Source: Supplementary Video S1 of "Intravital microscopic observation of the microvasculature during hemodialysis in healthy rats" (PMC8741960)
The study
The authors build a miniature dialyzer and extracorporeal circuit for healthy, isoflurane-anaesthetised male Wistar Kyoto rats, and film the small blood vessels of a surgically exposed hind-limb muscle, the extensor digitorum longus (EDL), at baseline, during a sham bypass and during hemodialysis.

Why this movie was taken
It is the video for Fig. 2A, a baseline observation of the EDL before hemodialysis starts, made after a 30 min rest following surgery. It is one greyscale panel. The muscle is lit from the other side (transillumination) and filmed through a 450 nm band-pass filter that enhances the visibility of red blood cells; there is no fluorescent label. Recordings were made at 30 frames per second for 60 s; the playback speed and the time span of this file are not stated. No clock or scale bar is printed. The paper gives the total field as 233 × 373 µm, but whether this file shows all of it is unsure.

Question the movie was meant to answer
Can blood flow be seen in the muscle's small vessels at baseline, and in which vessels?

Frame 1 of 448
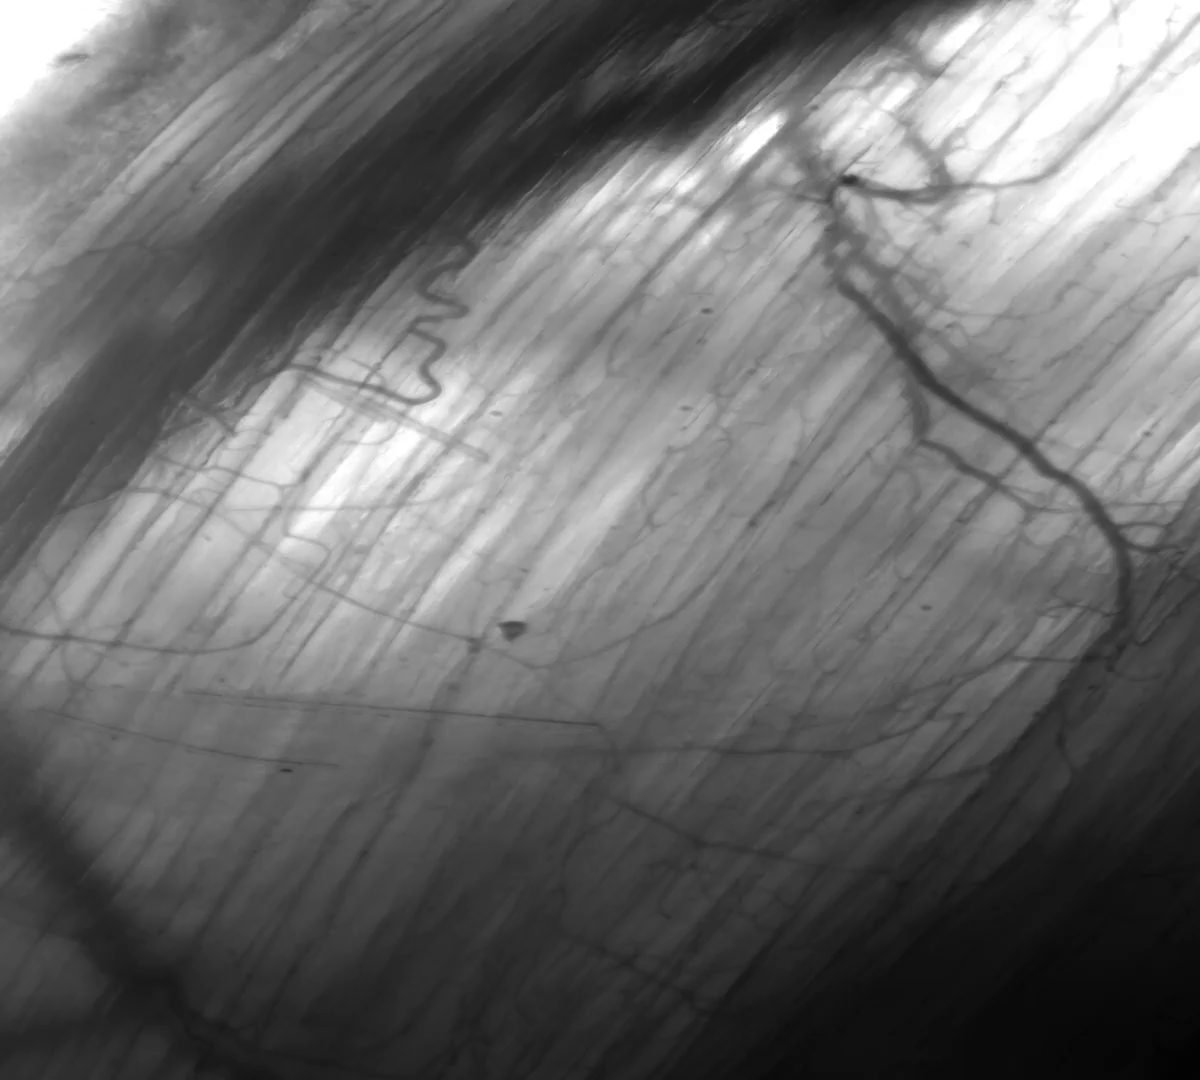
The hind-limb muscle of the anaesthetised rat is perfused by a branching vascular tree. Arterioles normally set how much blood enters by tightening or relaxing their smooth muscle; capillaries running along the fibres deliver oxygen to them as red cells squeeze past in near single file, and venules collect the blood. This recording asks which of these vessels carry visible flow after surgery and rest, giving the reference against which hemodialysis will be judged.

Hemoglobin absorbs strongly near 450 nm, so blood-filled vessels stand out dark against the transilluminated fibres. The muscle holds blood at several levels of the tree: a thick trunk gives off side branches, finer vessels cross the fibres obliquely, and many thin dark lines follow the fibre axis, as capillaries do, though some may be fibre borders. One vessel folds into tight bends, perhaps slack taken up when the muscle shortens. The broad dark bands are probably large vessels or thicker tissue out of focus.

The main vessels contain red cells and look continuous, without obvious gaps or leaked blood around them. A still image cannot show whether that blood is moving, or distinguish arterioles from venules; flow direction at the branches will help decide.

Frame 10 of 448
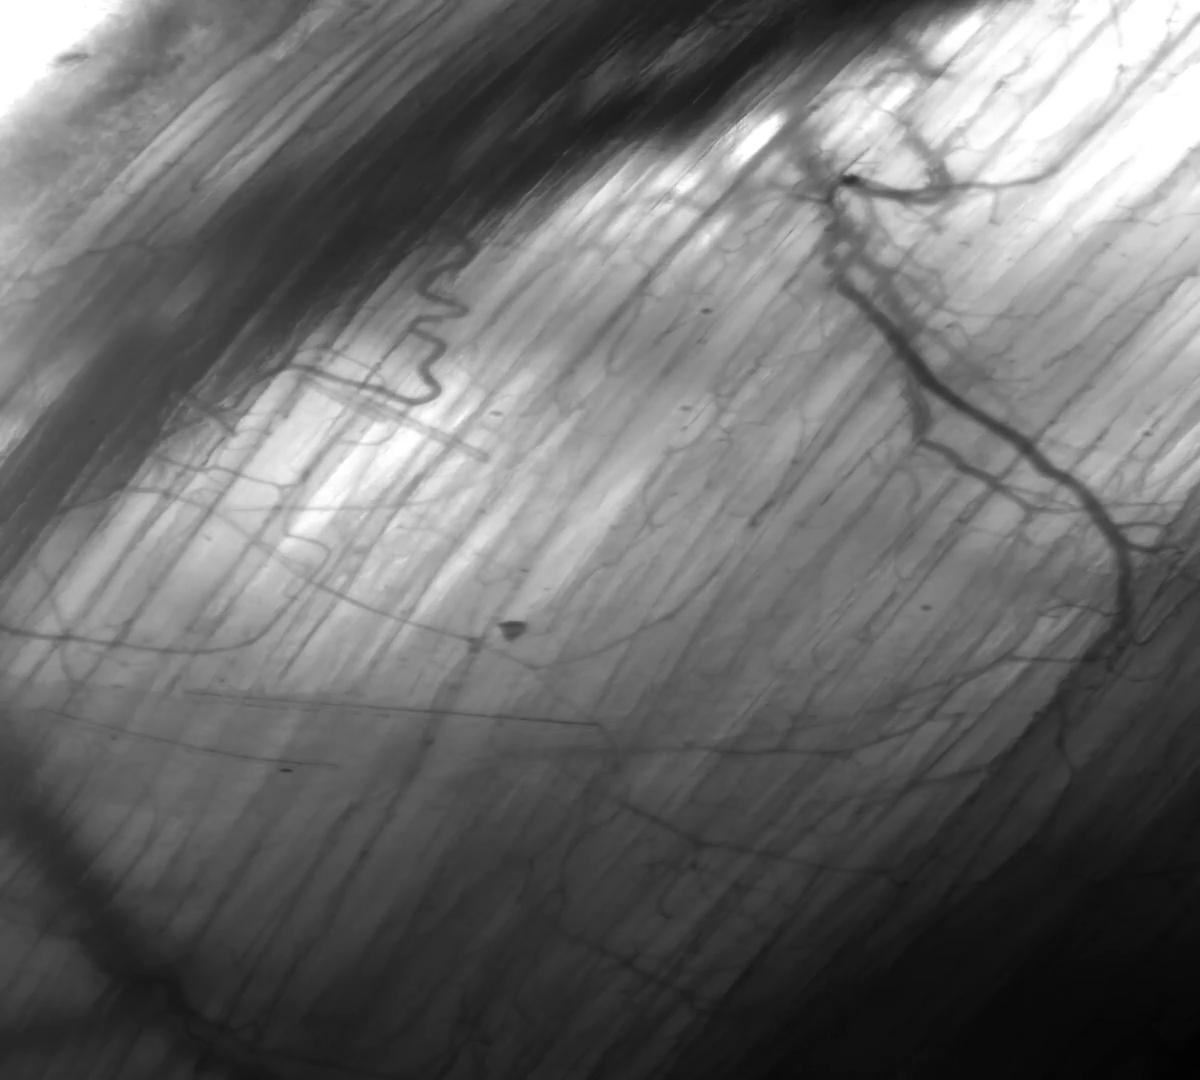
The muscle is perfused from the first frames. A capillary running along the fibres beside the folded vessel carries a train of red cells and plasma gaps, advancing by about the same distance in every frame. Blood also moves through the folded vessel, roughly twice as fast, passing through its bends toward the broad dark band, and a fine vessel on the far side of the trunk carries its cells toward the trunk.

The trunk itself looks almost uniform. Where red cells are densely packed, one cell replaces another with the same absorbance, so moving blood can pass unnoticed; capillaries reveal flow because plasma gaps between their red cells let more light through. No arteriole visibly constricts or dilates, which is expected over so few frames, because smooth muscle usually takes seconds to change a vessel's diameter. Arterioles and venules cannot be told apart yet, although a fine vessel emptying into the trunk is a first hint that the trunk collects blood.

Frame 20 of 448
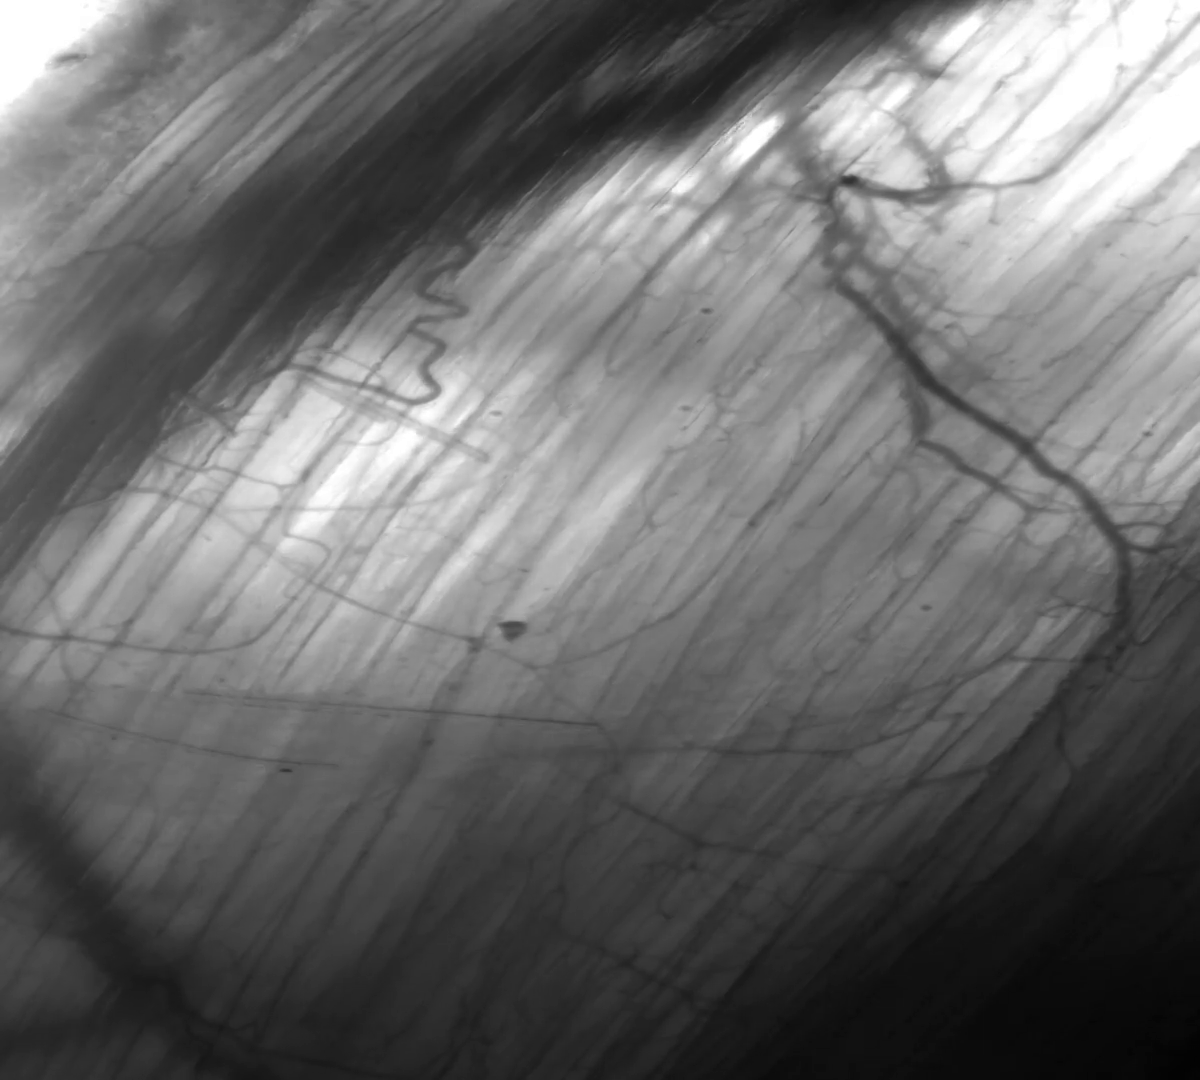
Blood drains through the side branch at the trunk's upper end. A pale, plasma-rich gap enters the branch's outer limb at about frame 12, passes the junction with the arching vessel and reaches the dark point by frame 17; red cells fill in behind it within a few frames. The dark point is therefore where this branch delivers its blood, not where it starts.

A second gap, coming up a capillary between the fibres, enters the slimmer vessel that follows part of the trunk at about frame 16. In skeletal muscle, arterioles and venules often run as pairs, but a companion that receives capillary blood is more likely a collecting venule than an arteriole.

The muscle also makes a very small, brief sideways shift, greatest near frame 18, probably a breath. The trunk, its branches and the folded vessel keep their calibre, so the changes in darkness here come from the blood and this shift, not from a change in tone.

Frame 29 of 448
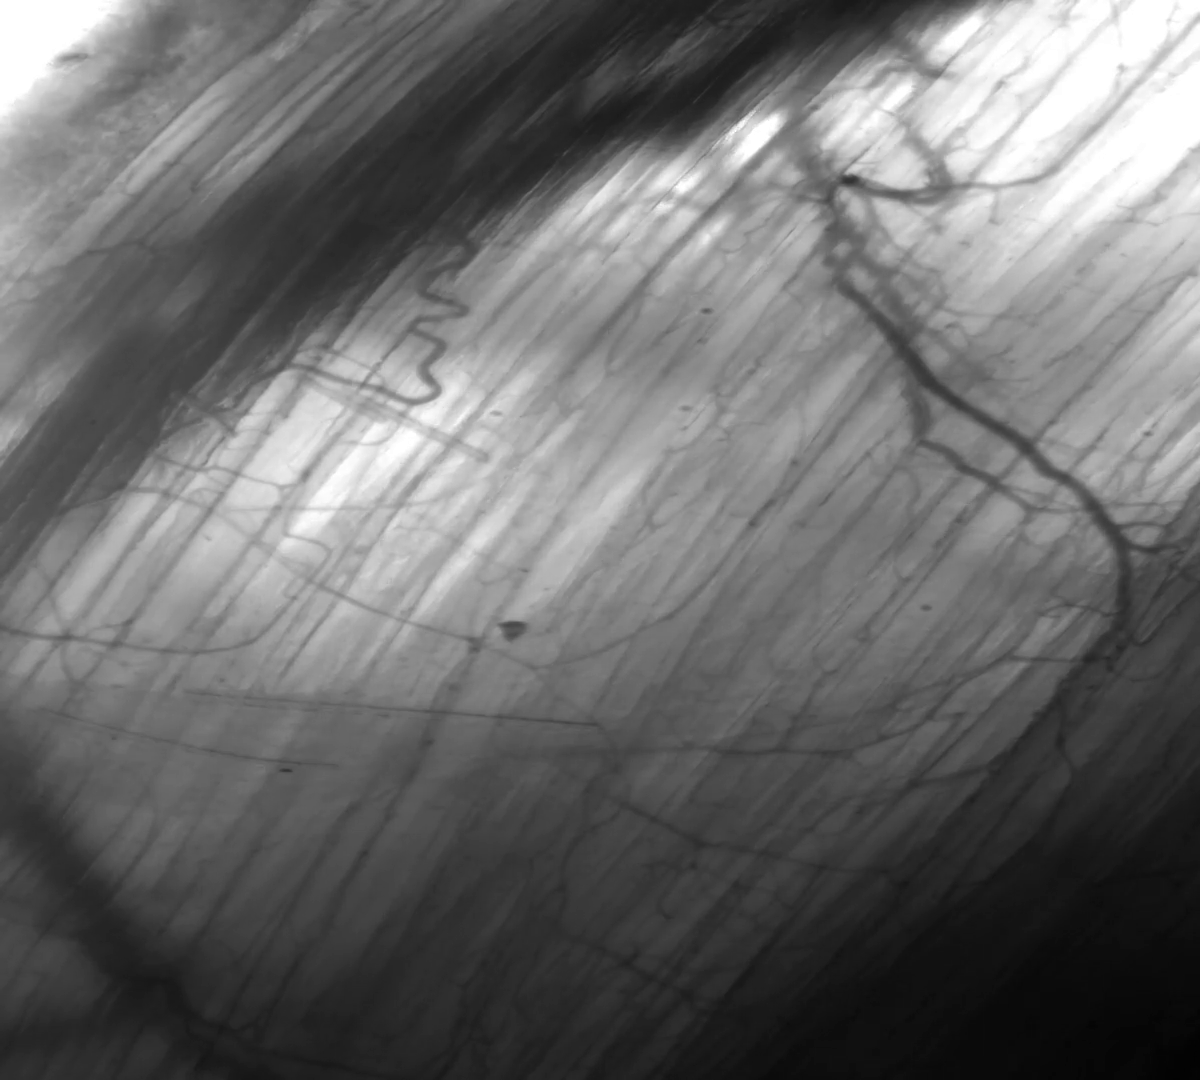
The trunk carries blood toward its upper end. Between frames 20 and 29 contrast advances along it in that direction, about three times as far per frame as red cells travel in the capillary beside the folded vessel. A second plasma-rich gap climbs the capillary below the companion and reaches it during this interval. Since both the trunk and its companion receive blood from finer vessels, both behave as collecting venules, and an arteriole–venule pairing is not supported.

The small interlinked vessels around the trunk's upper end offer blood several routes. In other microvascular beds such cross-connections let flow redistribute when one path narrows; whether these do so is a guess, since some may simply overlap at different depths. The companion blurs where it approaches the trunk, probably because it passes out of the focal plane, so whether the two join there cannot be seen. Vessel calibre is unchanged.

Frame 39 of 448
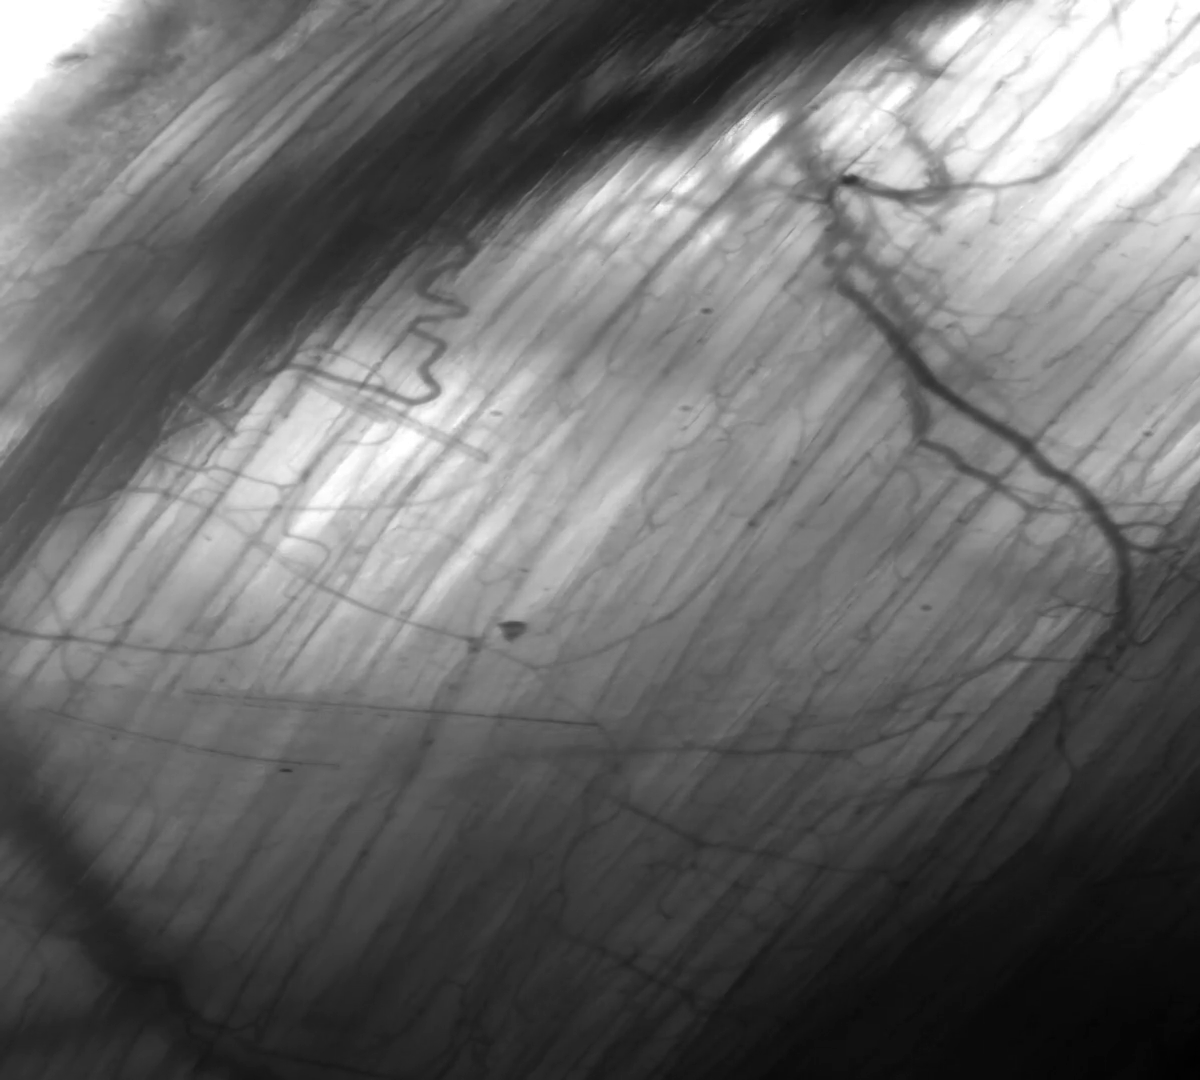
The folded vessel carries a pale body far more slowly than its red cells. Between about frames 28 and 40 the body creeps 1–2 pixels per frame in the direction of flow, while the blood around it moves more than ten times faster. It is probably a white cell, which contains no hemoglobin, held back by contact with the vessel wall; without a label this stays a guess. Rolling is typical of venules, but here it is not enough to identify the vessel.

Elsewhere supply continues: red cells keep advancing in the capillary beside the folded vessel, and a pale gap enters the trunk near frame 30 through a vessel joining its lower part. The very dark point at the trunk's upper end stays put. Having received the earlier plasma gap, it is most likely a vessel turning into the depth of the muscle, where light crosses a longer column of hemoglobin, and less likely a fixed clot or surface speck. It would carry the side branch's blood away from the surface. Calibres hold.

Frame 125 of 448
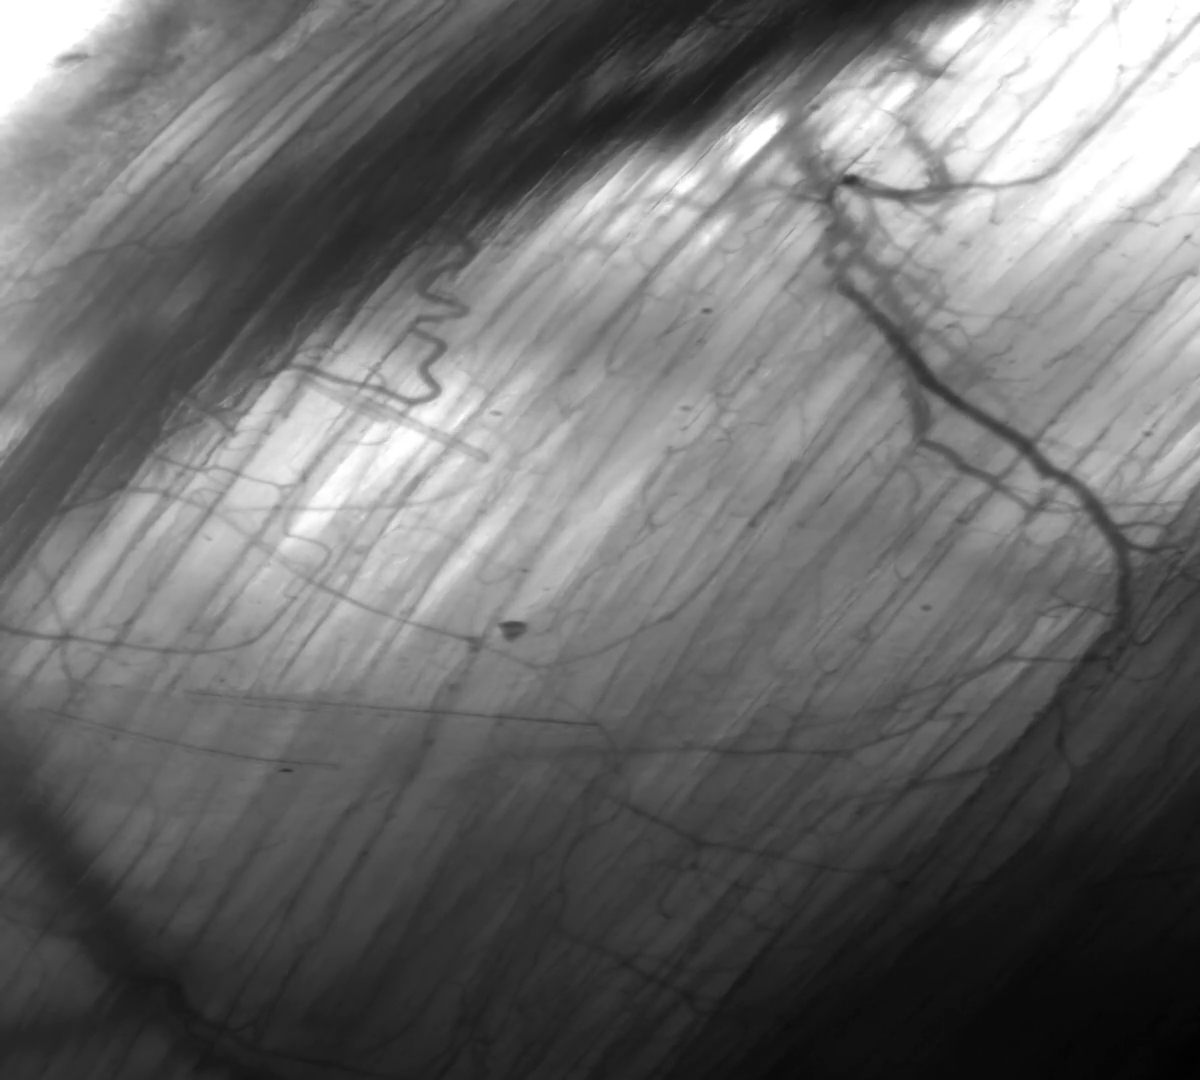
The capillaries drain into the trunk, which identifies it as a collecting venule. Plasma-rich gaps run up a fine vessel beside its lower end and enter it near frames 59 and 73, and others travel along capillaries into the companion near frames 96 and 108. The side branch passes another gap to the dark point at frames 44–49. In the trunk, paler stretches move toward its upper end, for example around frames 103–111.

A second pale body creeps along the trunk from about frame 110 at less than a tenth of the speed of its blood. It is probably a white cell rolling on the wall, as leukocytes do in venules of rat muscle [PMC1392236].

The muscle shifts slightly again near frames 59 and 96, about 38 frames apart, which suits breathing. The loops beside the upper trunk lie where contrast varies with both these shifts and red-cell filling, so their fading cannot be assigned to either. Calibres stay within a few percent, with no sustained constriction or dilation.

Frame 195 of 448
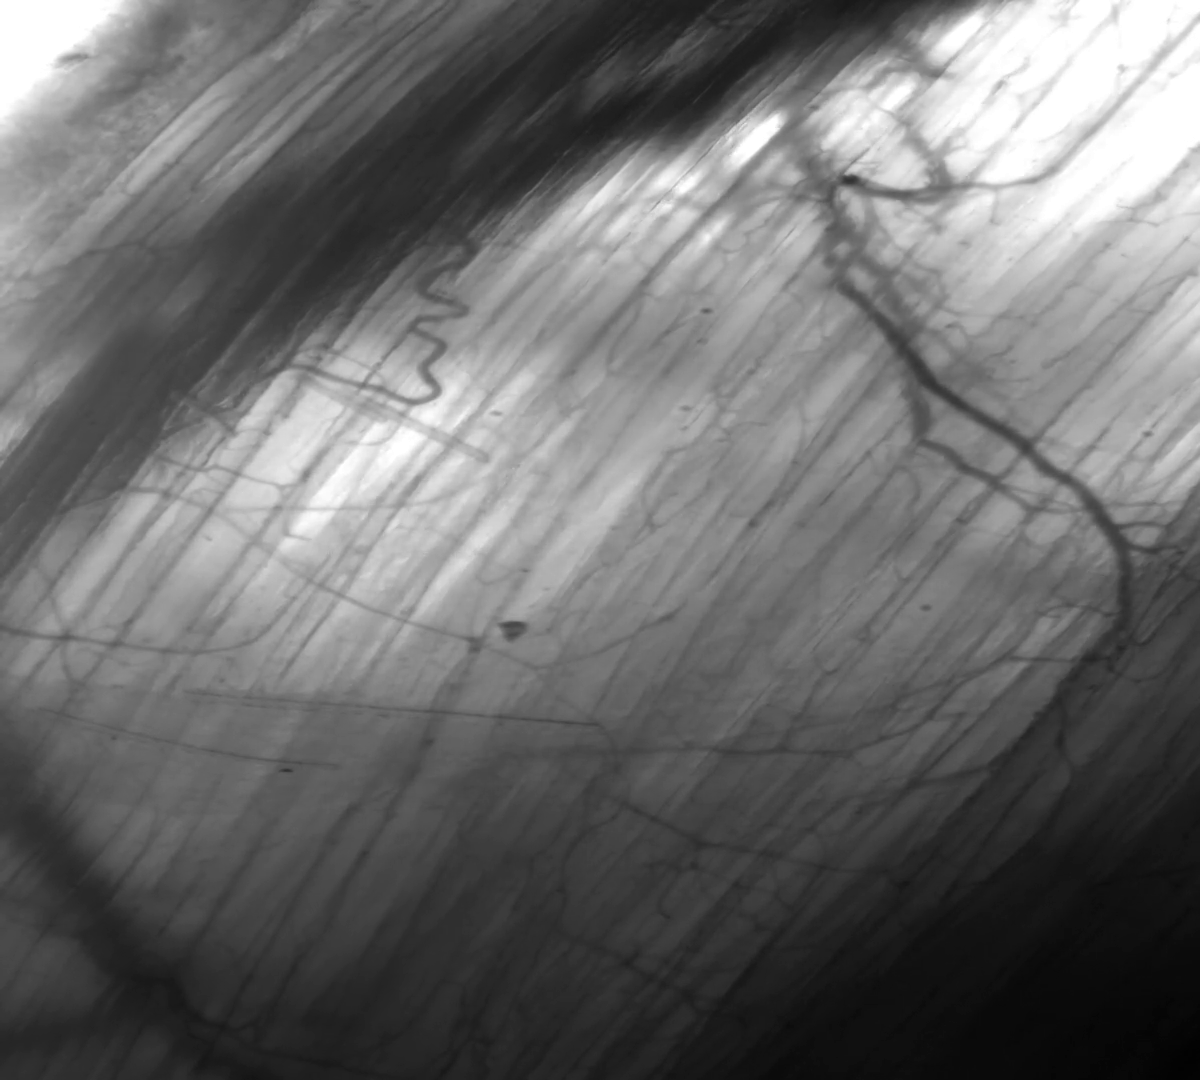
The muscle's collecting vessels keep filling from capillaries that carry red cells unevenly. In the lower-left part of the muscle, away from the trunk, a short cross-vessel delivers several plasma gaps near frames 130–145, and again from frame 194, into the capillary running beside the folded vessel; the gaps pass on down a common channel leading away from the trunk. Two streams therefore merge there, and this blood leaves by a different route from that draining to the trunk.

Near frame 158, pale blood from two side vessels meets at the lower trunk and is carried up it, and further gaps enter from the fine vessel lower down between frames 142 and 190. Pale bodies, probably white cells, go on creeping along the trunk wall.

The small loops below the folded vessel show no lasting loss of red cells; their contrast near frame 195 is as strong as before. The trunk, companion and folded vessel keep their calibre, so the variation lies in how cells are spaced, not in vessel tone.

